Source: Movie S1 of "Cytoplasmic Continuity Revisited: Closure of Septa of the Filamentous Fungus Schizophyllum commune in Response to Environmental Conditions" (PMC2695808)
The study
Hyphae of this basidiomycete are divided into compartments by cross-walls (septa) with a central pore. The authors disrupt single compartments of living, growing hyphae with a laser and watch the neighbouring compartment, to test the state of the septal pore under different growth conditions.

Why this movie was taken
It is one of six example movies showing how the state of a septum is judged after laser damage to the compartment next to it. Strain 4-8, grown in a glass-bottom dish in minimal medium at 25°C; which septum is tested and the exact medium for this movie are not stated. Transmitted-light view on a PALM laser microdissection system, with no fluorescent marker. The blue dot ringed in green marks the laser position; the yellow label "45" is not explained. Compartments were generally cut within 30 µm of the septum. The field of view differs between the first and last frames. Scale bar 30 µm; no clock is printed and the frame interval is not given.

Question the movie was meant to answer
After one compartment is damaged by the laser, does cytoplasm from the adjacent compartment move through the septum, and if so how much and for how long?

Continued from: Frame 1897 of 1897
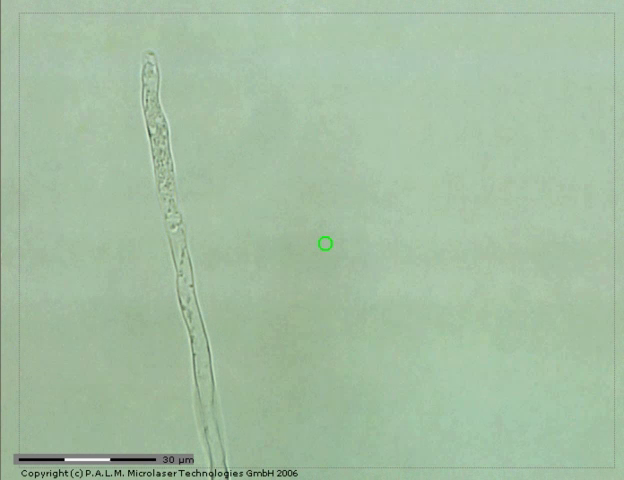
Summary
Septa divide the *Schizophyllum* hypha into compartments under turgor. Cutting one compartment drops its pressure, so an open septal pore should leak cytoplasm toward the wound. With no frame interval, times are in frames. The hypha was still until the laser cut it between frames 129 and 133. On the rootward side, a domed crossbar about 24 µm from the laser kept granules and vacuoles in place behind it (followed to frame 781), while the stump in front stayed empty. On the tipward side the cut compartment emptied through the breach. Granules ran toward the wound, mostly at 0.4-0.7 µm per frame with one near 1, slowed after about frame 500 and stopped by about 605. Escaped cytoplasm formed a clump about 10 µm wide that stopped growing by about 361. Tipward, a pale tube ran about 75 µm to a side branch. There, from about 889 to 1160, granules crept wound-ward at 0.05-0.08 µm per frame, packed against an oblique line and slowed to about 0.01. The apical cytoplasm, about 180 µm beyond the branch, remained in place and the tip did not visibly grow (1641-1897).

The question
For the rootward septum, the answer is probably no: cytoplasm did not visibly move through it. It lies within the usual 30 µm of the cut, so it is probably the one tested. Its neighbour's vacuoles kept their position after the cut to within about 0.5 µm, while on the other side of the same wound granules streamed past for hundreds of frames. The pore was therefore probably closed from the start. The only possible leak is a bead on its wound face, about 1 µm wide just after the cut and 2 µm by frame 621, or about 4 µm³ at most; debris or a membrane vesicle would look the same. The two interruptions tipward of the laser in frame 1 vanished together at the cut and left no crossbar, so they were probably bridges between vacuoles. The fast outflow hence does not report a septal pore near the wound. The oblique line by the branch is less certain. At the measured speeds well over 100 µm of granule travel passed the wound, more than the tube between wound and line could supply, so material probably came from beyond it. If it is a septum, it was open at first and later held granules back; if it is a fold, it says nothing about pores.

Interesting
1. The clump stopped growing by about frame 361, yet granules kept running toward the wound for some 240 frames more, finally packing at the cut end. Particles may gel or coagulate and filter the breach while clear vacuolar fluid escapes. The timing is fairly sure; a sealing role is a guess. Instant gelation of escaping protoplasm is known in fungi without septa, whereas in this fungus's group septal pore caps are thought to limit leakage [PMC10023807]. Cutting in medium with altered calcium, or adding a soluble fluorescent protein, would test this.

2. The dense apical cytoplasm, about 30 µm long, stayed while the hypha behind it was sparse and vacuolated. Cytoskeletal anchoring, intervening vacuoles or a septum near the branch might protect the growth zone. Confidence is low, since the tip was not filmed before the cut. Filming the tip throughout, with and without actin inhibitors, would distinguish these.

3. Granules and small vacuoles packed against the oblique line as their advance slowed, while the few granules on its wound side stayed still for as long as they could be followed (873-1041). Organelles may physically clog a pore, or pile up behind one already closed, or behind a pinched fold. The packing is sure, its cause unclear. A wall or membrane stain would show whether a septum is there; labelled organelles plus a soluble fluorescent protein would show which stops first.

